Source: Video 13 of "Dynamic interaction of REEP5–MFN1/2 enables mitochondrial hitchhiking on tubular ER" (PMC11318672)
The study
The authors ask whether REEP5, a protein that shapes ER tubules, works with the mitochondrial proteins Mitofusin 1 and 2 (MFN1/2), and what this pair does for mitochondria in cultured cells.

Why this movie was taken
It tests what happens when a normally reversible interaction is made irreversible. A live U2OS cell (human) expresses FRB-mEmerald-REEP5 and FKBP-HaloTag-MFN1; rapamycin locks FRB to FKBP. Red is FKBP-HaloTag-MFN1, marking mitochondria. Green is given in the caption as the ER marker mCherry-KDEL (shown in false colour); the mEmerald-REEP5 channel is not listed as displayed. Three panels show the same field: merge on the left, red alone in the middle, green alone on the right. Laser-scanning confocal, one frame every 19.2 s, clock from 0 to 768 s. Rapamycin (20 nM) is added during the recording; a '+ Rapamycin' label is absent in the first frame and present in the last. Scale bar 2 µm.

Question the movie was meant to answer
Does locking REEP5 to MFN1 change the mitochondria or their relation to the ER, and if so how and when?

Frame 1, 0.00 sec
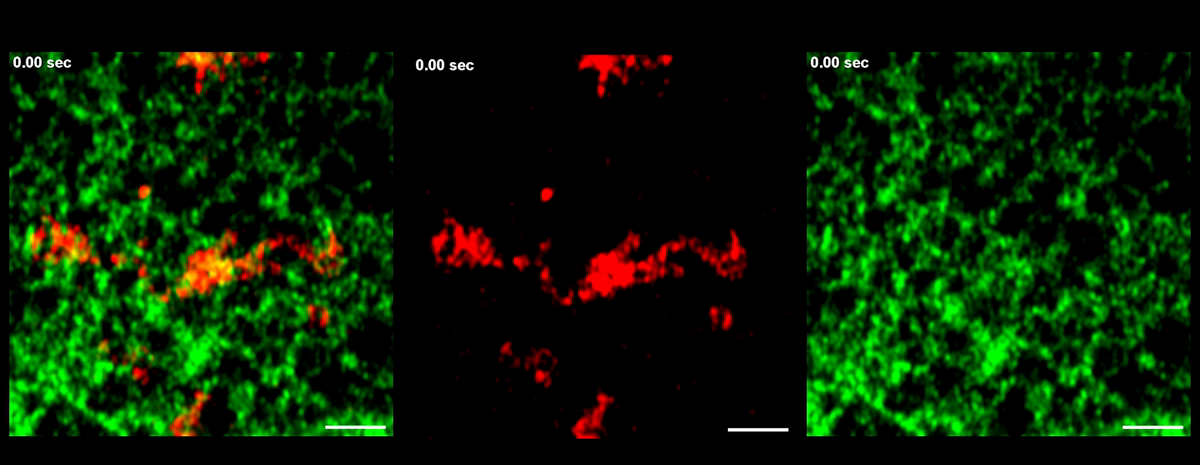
The ER and mitochondria of this U2OS cell share crowded cytoplasm and touch at many small sites that normally form and release. REEP5 sits in the ER membrane as hairpins that help curve it into tubules. MFN1 is a GTPase of the mitochondrial outer membrane, best known for tethering and fusing mitochondria. Rapamycin will bridge FRB on REEP5 to FKBP on MFN1, turning any transient meeting of the two into a lasting link, so the experiment asks what mitochondria lose or gain when they cannot let go of the ER.

No rapamycin label is present yet, so this is the baseline. The ER, marked by KDEL in its lumen, forms a fine mesh that is thickest in a corner with few mitochondria and thins to rounded gaps toward the opposite corner. Mitochondria carrying MFN1 occupy only part of it: knotted clumps about 2 µm across, joined by thin, beaded stretches, plus a few isolated fragments. They are therefore already clustered before locking, probably because extra MFN1 tethers mitochondria together, as overexpression does in other cells (PMC9076876). ER signal is about 1.5 times brighter in the clumps than just beside them, so clumps already hold or attract ER, but along the thin stretches it only matches the nearby mesh. Confocal overlap cannot prove contact, and REEP5 itself is not shown. Any effect of locking must be judged as a change from this state.

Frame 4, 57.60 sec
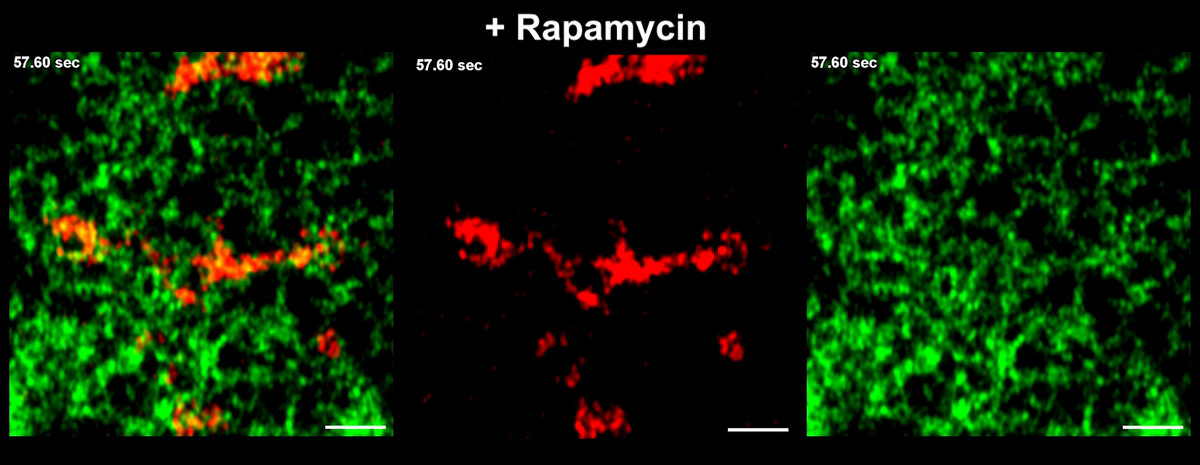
Rapamycin has just reached the cell: its label first appears at 38.4 s, so this frame samples only the first 20 to 40 s of exposure. The mitochondria show no clear change of shape yet. The leftmost and central clumps stay linked by a thin, beaded strand that keeps changing shape, as it already did before the drug. The leftmost clump now curls around a gap, but it was changing shape before the drug too. The lone fragment above the chain had vanished by 19.2 s and returned as a faint speck at 38.4 s, so it drifts through the focal plane and its loss is not due to locking.

ER tubules also rearrange from one frame to the next. Along the thin mitochondrial stretches the ER is now about 25% brighter than just beside them, whereas at 0 and 19 s the two matched. Early links could draw ER and strands together, but with two baseline frames this may be chance. FKBP-tagged proteins reached FRB on mitochondria within seconds in other cells given 200 nM rapamycin (PMC2845799). At 20 nM the drug must still enter, and REEP5 and MFN1 must meet across two membranes, so links are probably few.

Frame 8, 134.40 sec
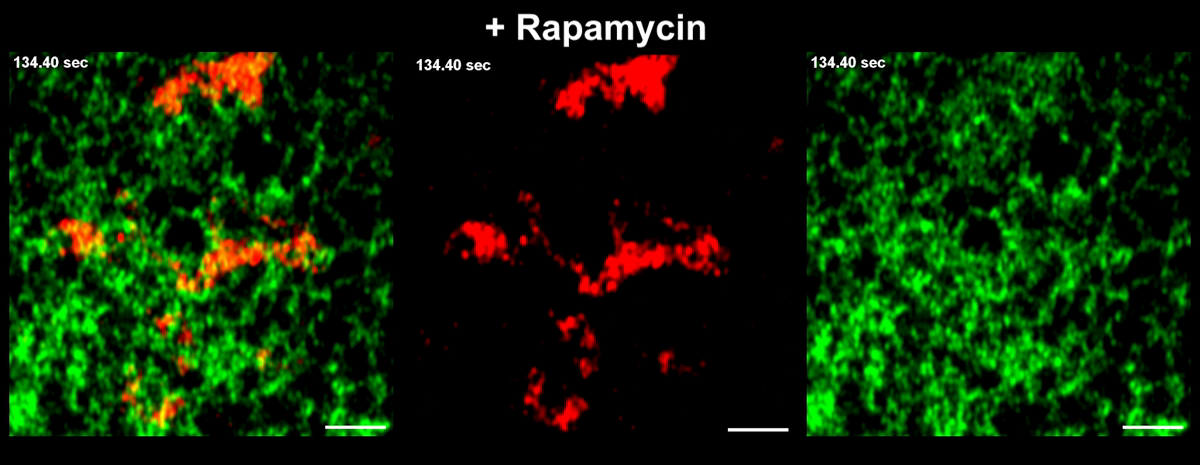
Between about 40 and 115 s after rapamycin is first labelled, the mitochondria are still remodelling, and nothing in their shapes yet separates locking from their ordinary movement. The leftmost clump has closed the gap it curled around and is more compact. The thin link from it to the central chain has become a few scattered beads, through either breakage or a slip out of the focal plane. Below the chain, a mitochondrion shows a curved, beaded arm by 96 s that breaks up into separate pieces by 134 s, while the small fragment to its right fades. The large cluster at the top extends further into view. Extension alongside compaction argues against a general collapse so far.

The ER stays an open, shifting mesh. It remains about 1.5 times brighter in the clumps than beside them, as before the drug. Along thin strands its excess swings between none at 96 s and about 30% at 134 s, so any closer pairing is not yet steady. A round ER-free space beside the chain also lacks MFN1, so it is probably an unlabelled organelle such as an endosome. REEP5–MFN1 links are probably accumulating, but at the molecular scale they could be invisible here.

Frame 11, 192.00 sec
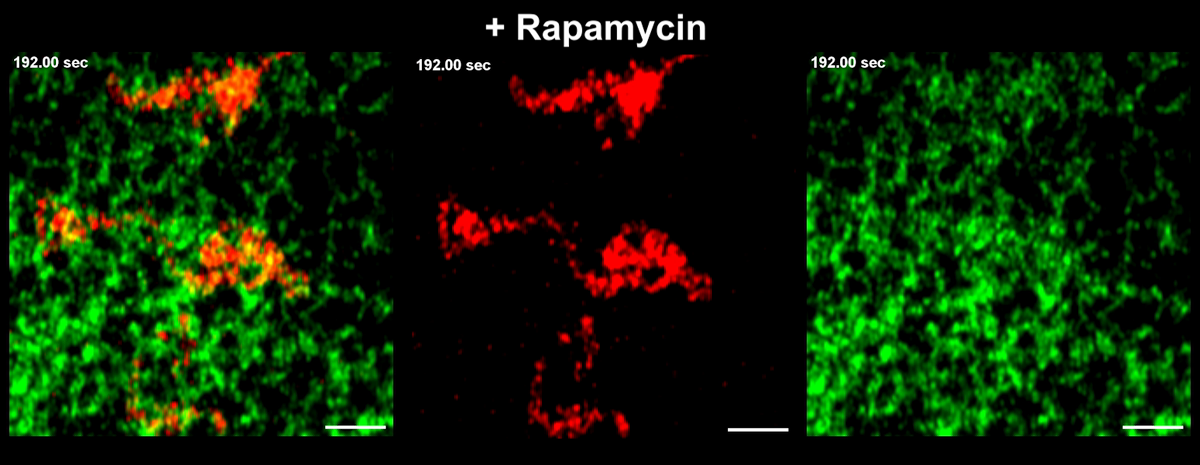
About 95 to 155 s after rapamycin is first labelled, the central mitochondria draw together while others stay extended, so the network is changing regionally rather than collapsing. The elongated central chain shortens and folds, mostly by 172.8 s, into a broader knot around a small gap that contains ER. Locked REEP5–MFN1 links could hold such folds to the ER, but motor pulling or MFN1 tethering between mitochondria could also produce them, and the leftmost clump had compacted and loosened before.

The top cluster does the opposite, sending a beaded arm sideways, so its mitochondria can still be pulled or spread. The strand between the leftmost clump and the central knot is traceable again, which favours a slip out of focus over the breakage suggested earlier. The lower pieces likewise line up again as a thin, beaded L.

The ER remains an open mesh, and the round ER-free space has gone by 153.6 s, as expected for a passing organelle.

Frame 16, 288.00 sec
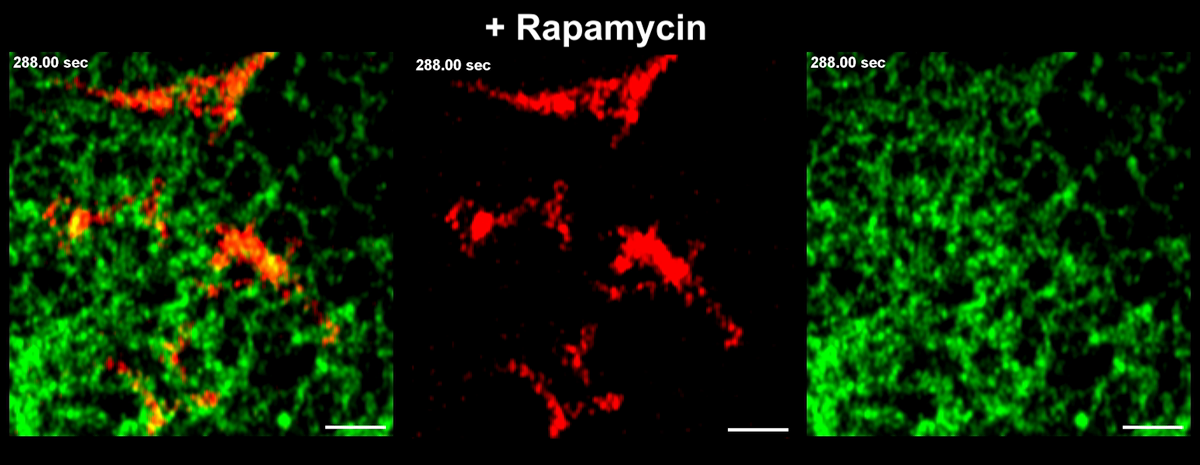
About 155 to 250 s after rapamycin is first labelled, the mitochondria are still being pulled into new shapes, so any links formed so far have not immobilised them. The central knot closes most of its ER-filled gap, but from 211 s it also sends out a thin, beaded tail, which is still extended at 288 s. The earlier folding was therefore not the start of a one-way collapse. The top cluster's sideways arm thins to a single row of beads by 230 s without fully withdrawing, thickens again, then tapers into a longer arm by 288 s, so membrane moves in and out along the same course. Motors on microtubules probably drive these extensions, as KIF5B does for thin mitochondrial tubules in other cells (PMC7478960), though ER tubules linked to MFN1 could also drag the membrane.

The strand from the leftmost clump is traceable to the central knot until about 250 s, then ends short of it in a small branched tip. This may be a break, but the strand has vanished and returned before. The lower L opens into a forked shape between 269 and 288 s.

The ER stays an open mesh, yet along thin strands it is 15 to 35% brighter than just beside them in every frame here, a modest but lasting overlap that was absent at 0 and 19 s.

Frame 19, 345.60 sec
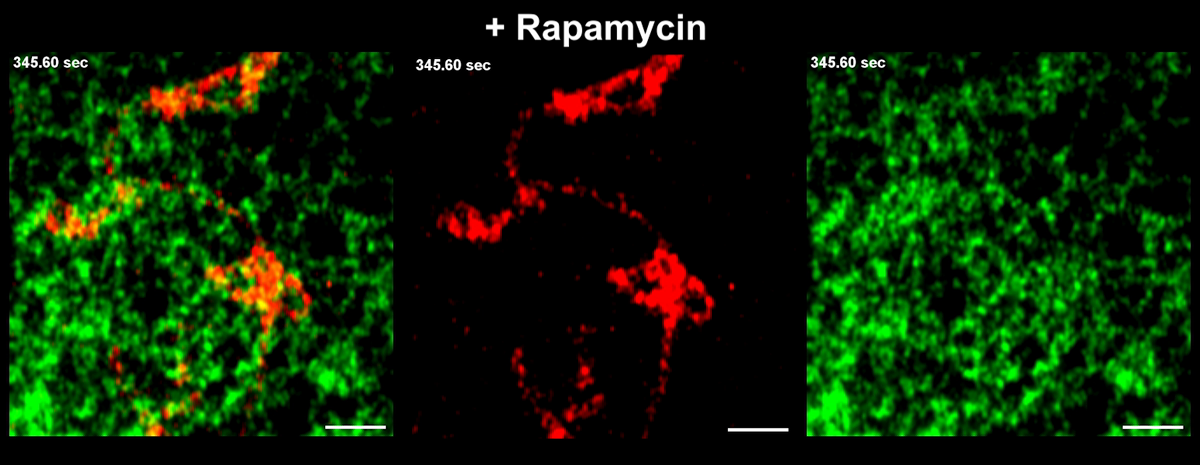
About 250 to 305 s after rapamycin was first labelled, the mitochondria spin out thin strands between compact clumps, the most widespread extension so far. By 307 s the top cluster has swung its sideways arm round into a slender, curved process, while the branched strand of the leftmost clump sends one beaded arm up to meet it and another toward the central knot. Growth thus comes from both partners. The upward arm crumples at 326 s, then shortens to a small node where the top process ends. A beaded arc about 5 µm long appears between the node and the central knot within one frame, while the knot, which has lost its outward tail, gains a strand running downward from 326 s. The gap noted at 250 to 288 s was therefore not a lasting separation, though beads alone cannot prove continuous membrane or fusion.

Such speed is compatible with motor pulling or with REEP5-linked ER tubules dragging mitochondrial membrane, but strands entering focus would look similar. The ER overlaps mitochondria most strongly so far: it is about 1.8 times brighter in the clumps than beside them, against 1.5 before the drug, and about 30% brighter along strands. Locking may be favouring contact and thin extension, but earlier strands came and went, so persistence is the test.

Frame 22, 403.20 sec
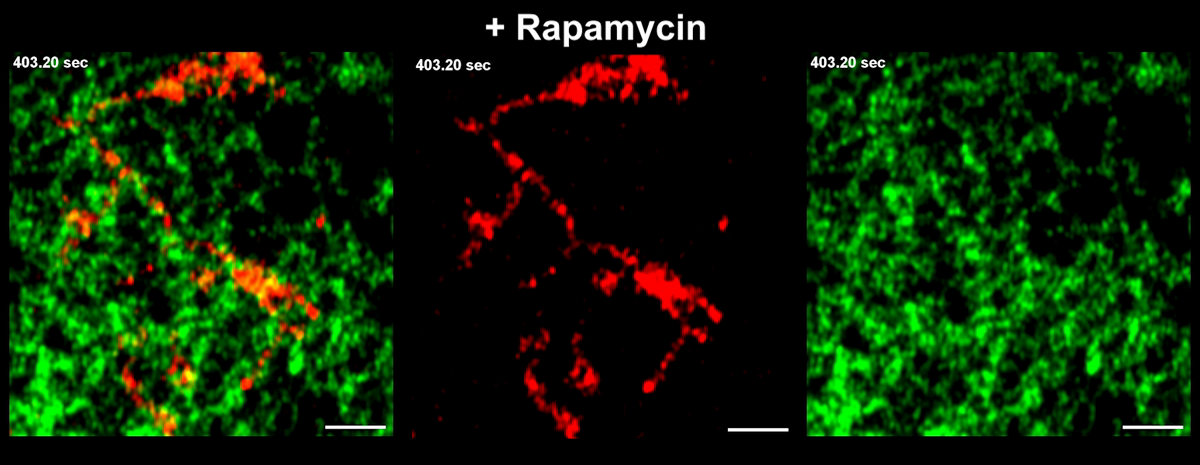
About 305 to 365 s after rapamycin was first labelled, the thin mitochondrial strands persist and strengthen, giving the first support for a sustained shift from clumps toward an extended network. The process from the top cluster and the arc to the central knot keep recurring in successive frames, merging into a three-way junction with the leftmost clump's strand. They straighten as if under tension, and their beads grow larger. The leftmost clump shrinks to a thin, forked remnant while the central knot loses its loop and stretches, so mitochondrial membrane is probably being drawn from clumps into strands.

The strands are still mobile: a side branch that leaves the long strand at 384 s is reduced to a few beads by 403 s, the knot's downward strand now ends shorter in a bulb, and small gaps leave continuity unproven. Locked REEP5 could let moving ER tubules pull mitochondrial membrane along, but motor pulling fits too. The strong ER overlap at the clumps has eased, so that peak was transient, but along strands the ER remains 15 to 25% brighter than just beside them. The mesh is too dense to show whether strands follow particular tubules.

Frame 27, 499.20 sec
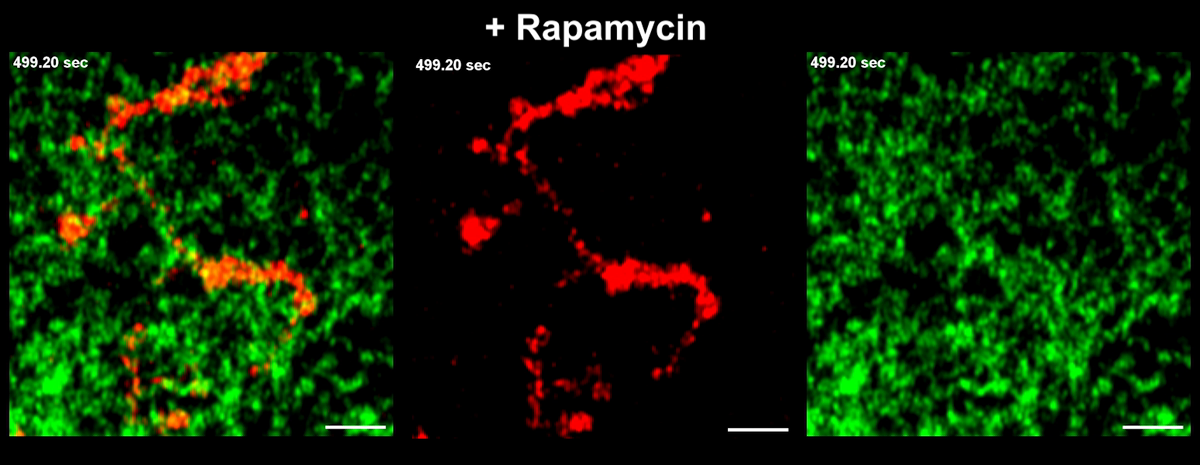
About 365 to 460 s after rapamycin was first labelled, the mitochondria keep one long connection while their thicker parts stretch into bars. The beaded strand between the top cluster and the central knot recurs in every frame despite bending and small gaps, so it passes the persistence test better than any earlier strand. Its side branch toward the lower pieces fills in again at 422 s, then shortens to a spur, so branches regrow from the same place. The knot draws out by 461 s into a thick rod with a hooked end, and the top cluster narrows into a tapering bar by 480 to 499 s.

Extension is not uniform. The three-way junction is lost by 422 s, and the leftmost clump becomes compact and bright again, so the earlier idea that its membrane was being drained into strands looks doubtful. The long strand's beads also shrink, and the lower pieces remain fragmented.

Locked REEP5–MFN1 links may hold stretched mitochondria along the ER, but motor pulling between anchored ends would look similar. The ER mesh keeps shifting without a new overall form, yet it stays 20 to 40% brighter along thin strands than just beside them, as expected if strands and ER move together.

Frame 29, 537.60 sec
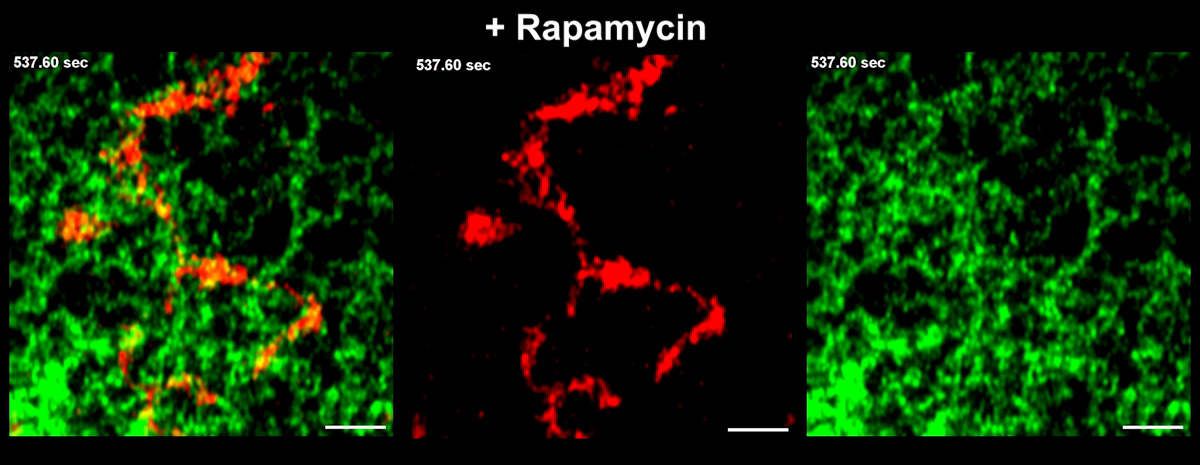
About 460 to 500 s after rapamycin was first labelled, the mitochondria spread their material more evenly along the extended network: thin strands thicken while a thick part thins. The long strand from the top cluster fills out from its upper end by 518 s, though with a gap in its middle, and becomes a sturdier, nearly continuous process down to the central knot by 538 s, so its thinning in the previous interval was temporary. The knot's rod, still whole at 518 s, then becomes a short body and a separate-looking hooked end, joined only by faint beads, while the hook's tail thickens. MFN1-bearing membrane has probably flowed into strand and tail, though focus shifts could contribute. The gap may be a stretched neck or fission; ER often marks fission sites in other cells, but that cannot be tested here.

The side branch beside the knot reappears and reaches toward the lower pieces, which line up into a curved, branched chain, while the leftmost clump stays compact and isolated. The ER stays about 30% brighter along strands than just beside them, which fits locked ER links. Its densest patch, however, grows in a corner with few mitochondria, so locking is not gathering the ER onto mitochondria. Motor pulling could still produce the extension.

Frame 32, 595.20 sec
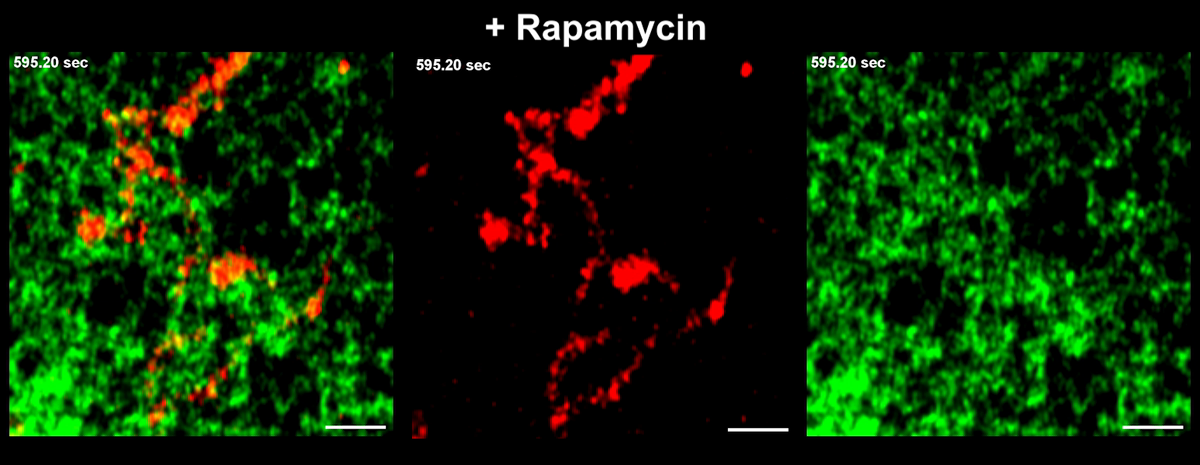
About 500 to 555 s after rapamycin was first labelled, the mitochondria shift from simple extension toward a branched, net-like form. The top bar lengthens at 576 s, but by 595 s it ends in a bulb beside thin, beaded strands that enclose a small ER-filled polygon. A new branch runs from there toward the leftmost clump from 557 s, ending that clump's isolation, though gaps leave continuity unproven. Polygons and junctions resemble ER geometry, as expected if locked REEP5 pulls MFN1-bearing membrane along ER tubules, but motor pulling with mitochondrial tethering remains possible.

The long strand thins and becomes gapped again, so its earlier filling was not a lasting redistribution. A side branch present at 576 s is gone by 595 s, and the central knot rounds up. The hook shrinks to a bulb with a thin upward process, while its tail gives way to a long beaded strand leading to the lower pieces, which curve into an oval.

The ER is 10 to 25% brighter along these strands than just beside them, less than in the previous interval. Its dense patch in the mitochondria-poor corner peaks at about three times the rest of the mesh, probably a sheet-like region or thicker cytoplasm entering focus rather than a response at mitochondria.

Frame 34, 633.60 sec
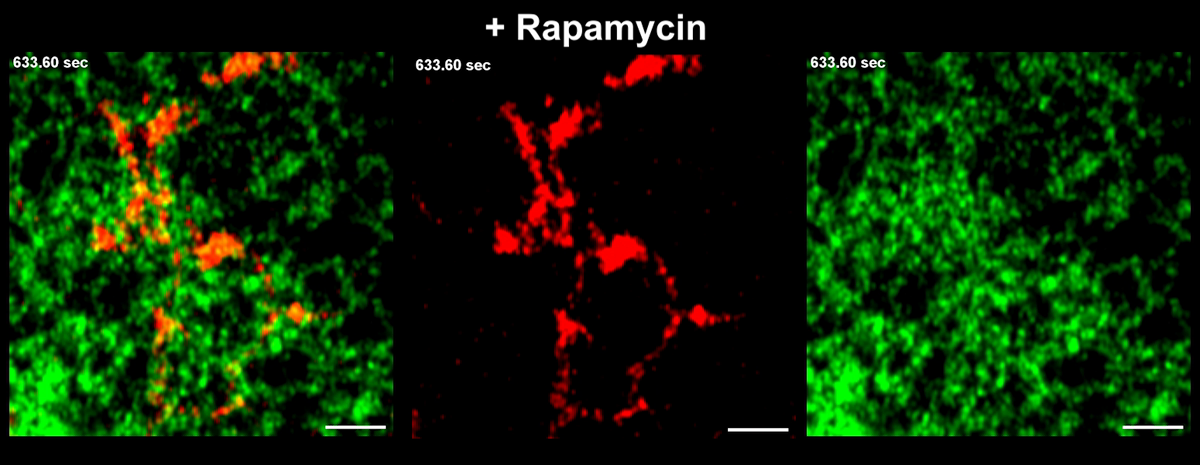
About 555 to 595 s after rapamycin was first labelled, the mitochondria join into a larger net: former ends and lower fragments become sides of a polygon. At 614 s the central knot caps a beaded ring about 5 µm tall, enclosing roughly 10 µm² of ER-filled cytoplasm. It is the first large loop of the movie. Its left side takes the course of the side branch that came and went since 384 s, and its right side that of the hook's beaded strand, so it was assembled from older parts. The hook's bulb meets the ring at a three-way junction, its process swung outward. The outline survives to 633 s, thinner and gapped along its base, so it is not proven to be continuous membrane.

Nearer the top, two roughly parallel strands converge beside the leftmost clump. The top bar, still connected at 614 s, has separated into two pieces by 633 s, through fission, stretching or a focus shift. The long strand to the central knot bends aside and is reduced to scattered beads, so the pattern outlasts its individual links.

Locked REEP5 could be drawing mitochondrial membrane into ER-like geometry, and the ER is 20 to 25% brighter along the strands than just beside them. Motor pulling plus MFN1 tethering could build such nets too, because thin tubules that extend and fuse form networks in other cells (PMC7478960).

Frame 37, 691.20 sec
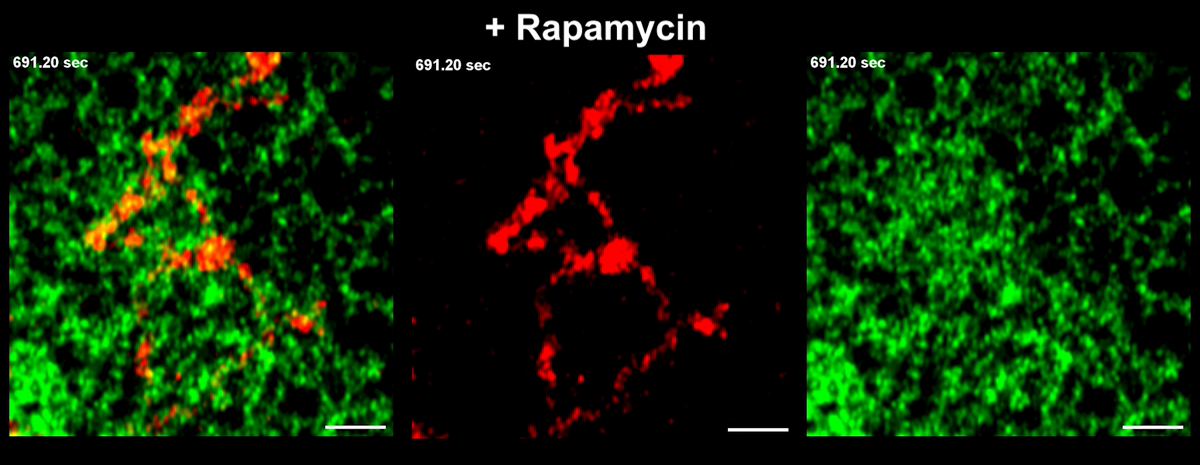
About 595 to 655 s after rapamycin was first labelled, the mitochondria hold the polygon while the upper network consolidates, so the net-like form persists even as its sides remodel. The ring below the central knot has now lasted nearly 80 s: its sides fill in at 653 s around about 12 µm², then its left side and base become gapped again by 691 s. Its outline resists collapse, as expected if MFN1-bearing membrane is held along ER tubules, although anchored ends under motor tension would also fit.

The two parallel strands shorten and merge into a thicker, branched body as the leftmost clump broadens. By 691 s these parts and the top pieces align into a nearly continuous, roughly 8 µm process. The top bar's separation was therefore not lasting; stretching, refocusing or fission followed by refusion could explain it. A beaded strand from this process toward the knot outlines a second, incomplete polygon.

The ER stays a shifting mesh that is about 20% brighter along the strands than just beside them, so strands and ER remain paired more than chance placement would give, without showing which tubule holds which side.

